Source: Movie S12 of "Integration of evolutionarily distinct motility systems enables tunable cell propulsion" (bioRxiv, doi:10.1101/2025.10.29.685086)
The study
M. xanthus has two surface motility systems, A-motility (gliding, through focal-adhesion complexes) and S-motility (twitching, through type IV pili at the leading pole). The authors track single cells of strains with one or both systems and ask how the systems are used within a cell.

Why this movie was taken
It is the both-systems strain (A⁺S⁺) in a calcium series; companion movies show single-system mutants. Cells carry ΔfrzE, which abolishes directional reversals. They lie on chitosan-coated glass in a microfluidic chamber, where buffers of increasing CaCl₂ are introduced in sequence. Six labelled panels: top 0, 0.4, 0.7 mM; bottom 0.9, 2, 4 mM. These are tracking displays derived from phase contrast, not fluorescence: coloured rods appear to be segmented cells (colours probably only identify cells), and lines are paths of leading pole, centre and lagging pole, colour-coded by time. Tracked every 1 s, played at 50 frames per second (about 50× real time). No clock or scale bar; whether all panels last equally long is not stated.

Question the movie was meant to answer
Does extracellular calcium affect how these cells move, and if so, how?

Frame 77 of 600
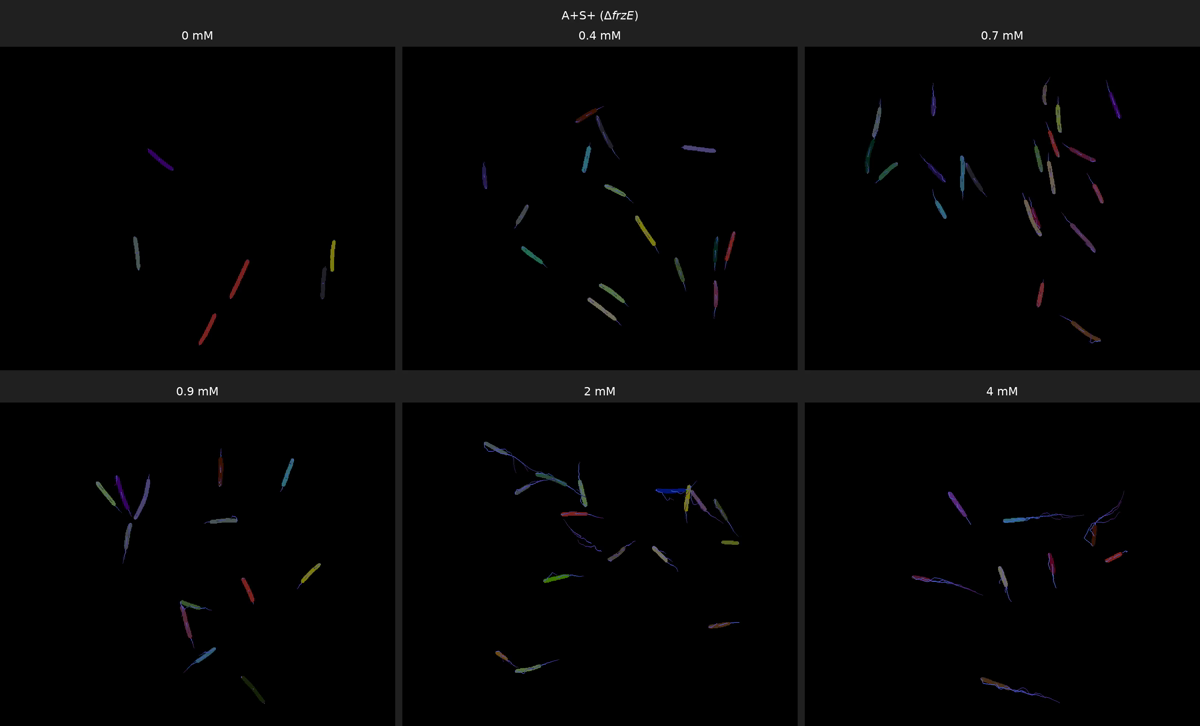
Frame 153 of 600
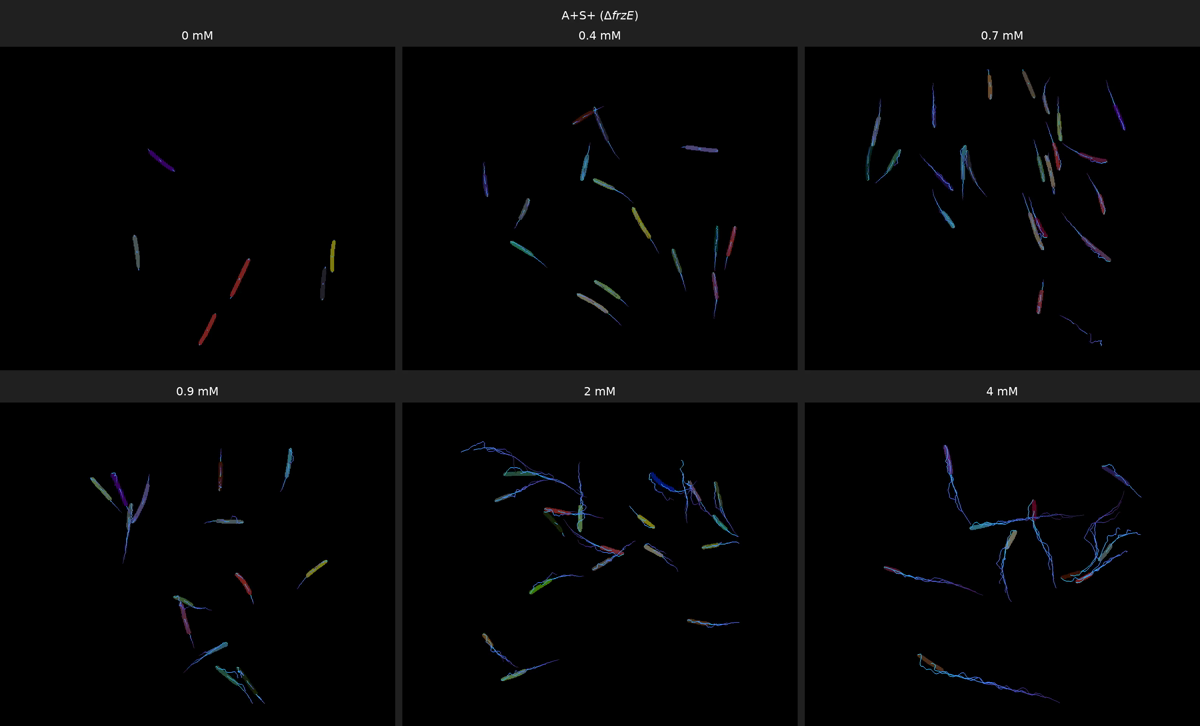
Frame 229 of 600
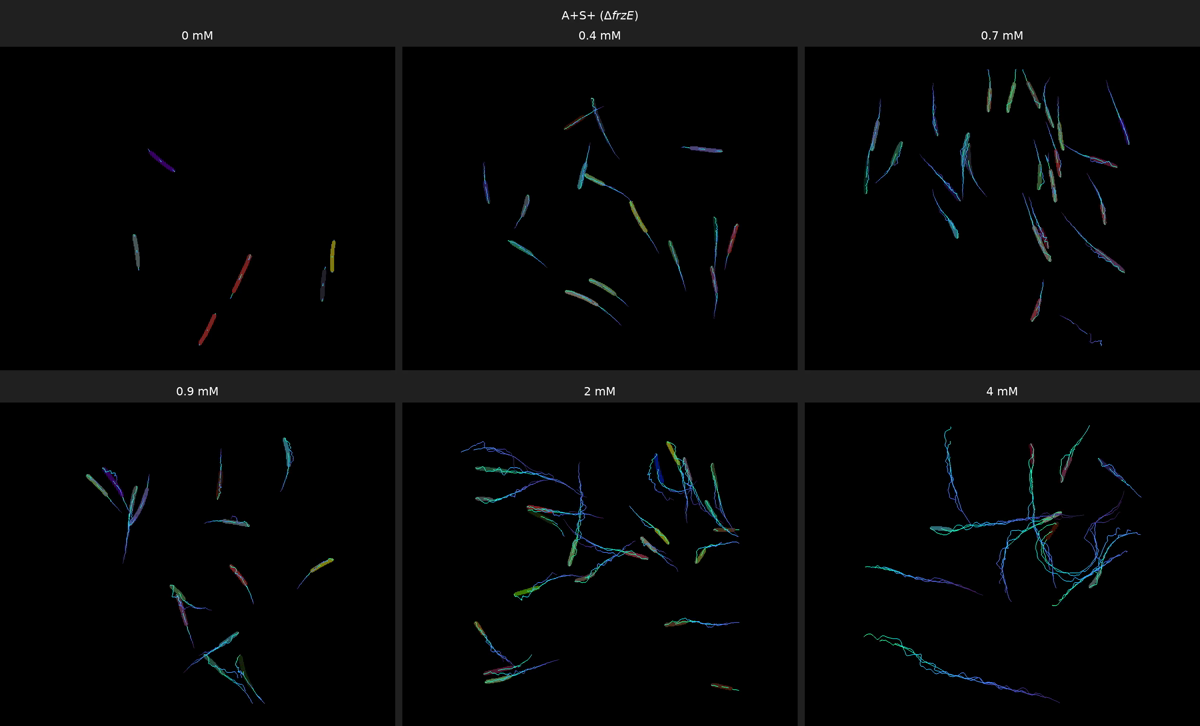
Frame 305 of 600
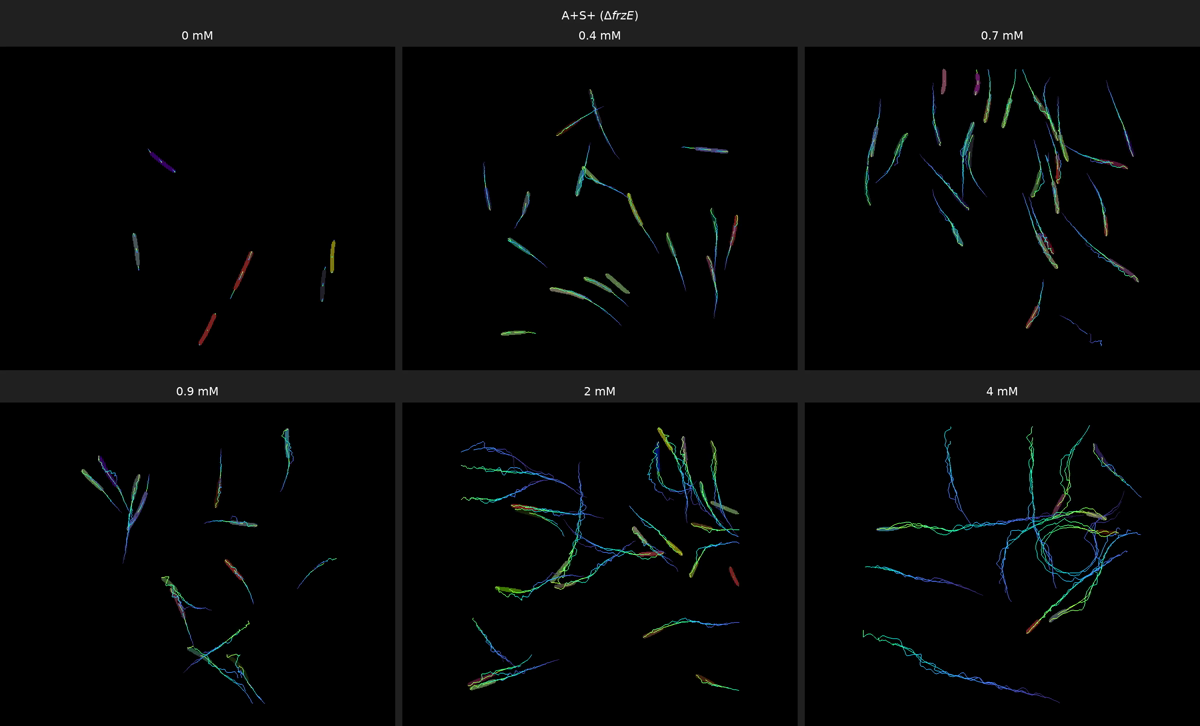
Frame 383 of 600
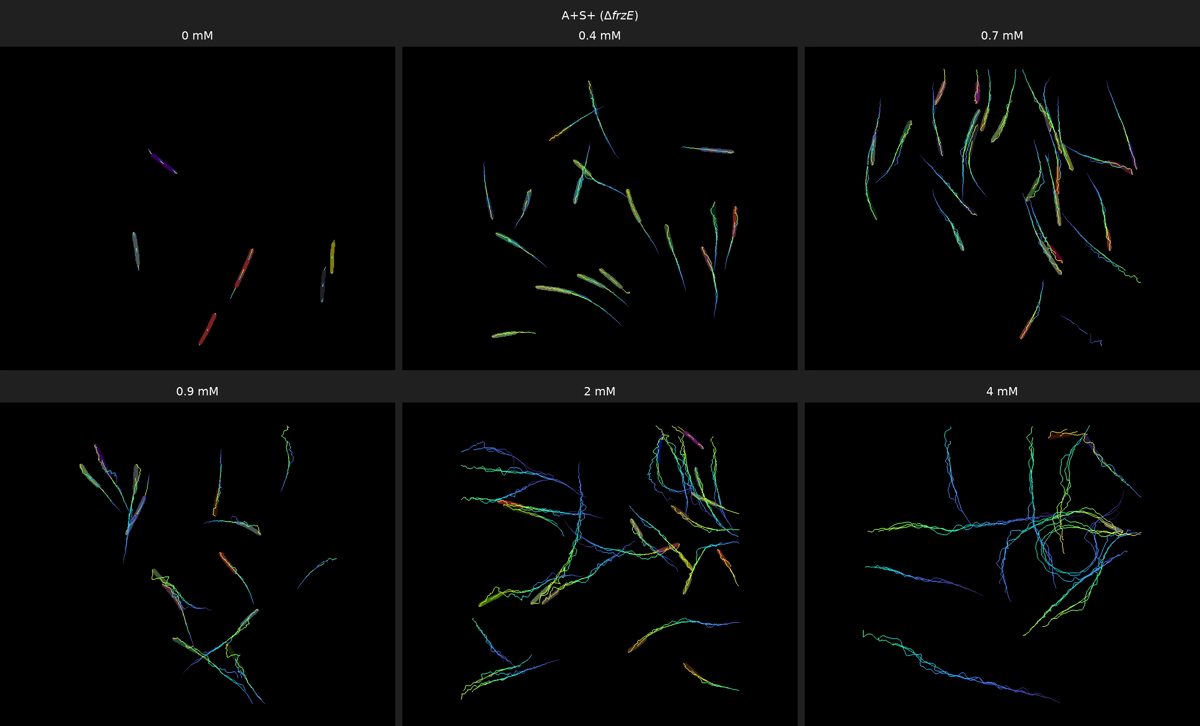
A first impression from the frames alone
A 4 mM cell bends onto another cell's old path and runs back along it. The cell approaches the earlier path at a steep angle. Between about frames 137 and 223 its axis turns strongly, and then it travels close to that path in the opposite direction to the cell that made it. The notes grouped this bend with the circling cell and suggested a bent body or off-axis adhesion. Following a deposited slime or polysaccharide trail is an alternative, and M. xanthus is known to follow trails. If so, part of the apparent free steering at high calcium would be capture by trails, through pili or adhesions gripping deposited material. A counter-example is that other 4 mM cells, including the one climbing just ahead, cross this path without turning onto it, so chance overlap remains possible.

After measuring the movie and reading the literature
Bacterium's run along an old path fits chance
One bacterium does bend and briefly run backwards along another's old path, but it made its sharp turn before reaching the path, then crossed it and left, and randomly moved copies of its own path overlap old paths as much in about one case in six to one in three.

Two things cannot be tested here: whether slime lies on the old path, and where this cell's pili gripped. The movie is a tracking display, so cause stays inferred.

Myxobacteria are known to follow slime left by others. The reported overlap is real for one cell. It climbs, bends clockwise and runs back along a path about 180-255 s old, aligned for 28 px, about 5 um on an inferred scale.

Its timing does not look like holding on to a trail. The sharp bend is at frames 139-155, with the nose an estimated 11-15 px short of the path. The cell reaches it later, crosses at a shallow angle near frame 243, and continues turning until well away. On the way it crosses another old path at 78 degrees without turning onto it. One arc describes the track, though its local curvature is jerky.

The most direct test moves this cell's own path among the same older paths. The copies match or exceed its overlap in 17-29% of cases, and its longest run in 13-27%. The overlap is therefore not remarkable.

The wider evidence is weak and mixed. Turning within half a cell length of first touch, 0 of 15 steep crossings ended aligned, but that test would miss slow or early turns and three of the fifteen are the reported cell. A wider test, which recovered 3 of 4 planted turners per panel, found 4 of 15 steep encounters ending aligned. At 4 mM it was 2 of 5, leaning towards following (P=0.06), both from the circling neighbour; at 2 mM 1 of 8 and in the twitching-only mutant 1 of 2, as in shifted controls. Turns near old paths at 4 mM are also slightly larger than elsewhere (13 versus 9 degrees). The total length run along old paths matches controls at both concentrations. In the twitching mutant at 2 mM the aligned fraction, but not length, exceeded controls.

Cells here also bend far from recorded paths: three other 4 mM tracks do so at 27-67 px. The paper shows arcing cells at high calcium and ascribes steering to pili. Its main Figs. 2-4 and supplementary Figs. S3 and S4 plot no encounters with older paths.

I put chance tangency of a curving cell at about 70%, for this cell only. Capture by pili reaching ahead, at about 18%, is not excluded: Fig. S4a shows pili of micrometre scale, and earlier deposits in the same channel are invisible. No general statement about trail following at high calcium is justified either way. Even if shown, it would be a new case of a known behaviour.

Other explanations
(a) Trail capture, with pili reaching ahead of the nose, ~18%. FOR: nose 11-15 px (~2-3 um) away at the bend; Fig. S4a shows polar pili of about that scale against its 2 um bar, in A-S+ cells; trail following is established in this species; 2/5 at 4 mM. AGAINST: cell leaves the path, crosses another undeflected, overlap not above its own null. 
(b) Fixed intrinsic curvature (bent body, off-axis adhesion) as sole cause, ~8%. FOR: one arc fits the track; a neighbour circles clockwise, radius ~28 px. AGAINST: jerky curvature with brief sign reversals. Two cells establish no handedness. 
(c) Influence of a live or untracked cell, ~4%. Cyan cell 29-36 px away, centre to centre, and moving away; untracked cells are removed from display. 
(d) Tracking artefact of the bend: unlikely; rod and pole paths agree by eye.

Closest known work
Nearest opened: PMC4550276: states M. xanthus cells meeting others' slime trails can reorient and follow, and models it. Same proposed behaviour; differs as simulation without calcium or pili-reach measurements. PMC4881031 (opened): trail/furrow following under gellan, with stained matrix; differs in crowded interstitial setting. PMC4880591 (opened): review, slime trails may be followed by others. PMC4731782: search hit only. Burchard 1982 and Ducret 2012: could not be opened. Left as new: nothing established; only the unproven suggestion that following might occur at 4 mM calcium on chitosan.

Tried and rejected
Correction to my first report: I wrote that turns at crossings were the same as or less than away from paths. In fact at S12 4 mM they are slightly more (11 vs 9 deg; within 6 px 13 vs 9), and at S11 4 mM 14 vs 12; only at S12 2 mM are they less (6.5 vs 13). The 85% given there was too high. 
Two detectors failed and were replaced; several cells are only partly tracked and fragments of one cell can count twice. S11 2 mM: aligned fraction 56/56 px is above null (P=0.000, 0.007), against my reading; total aligned length is not (P=0.17, 0.19), and there are no scorable encounters; parallel fragments of the same cell may contribute, not checked. Single mirror draw gave 56 px aligned at 4 mM against 39 real, 110 against 104 at 2 mM, but 71 against 56 and 27 against 59 in S11; one draw each, not used. Bends of 130-180 deg at 2 mM look like tracking jumps, so 2 mM bends were not used. Focal overlap is 23 px on its longest fragment and 28 px when stitched.

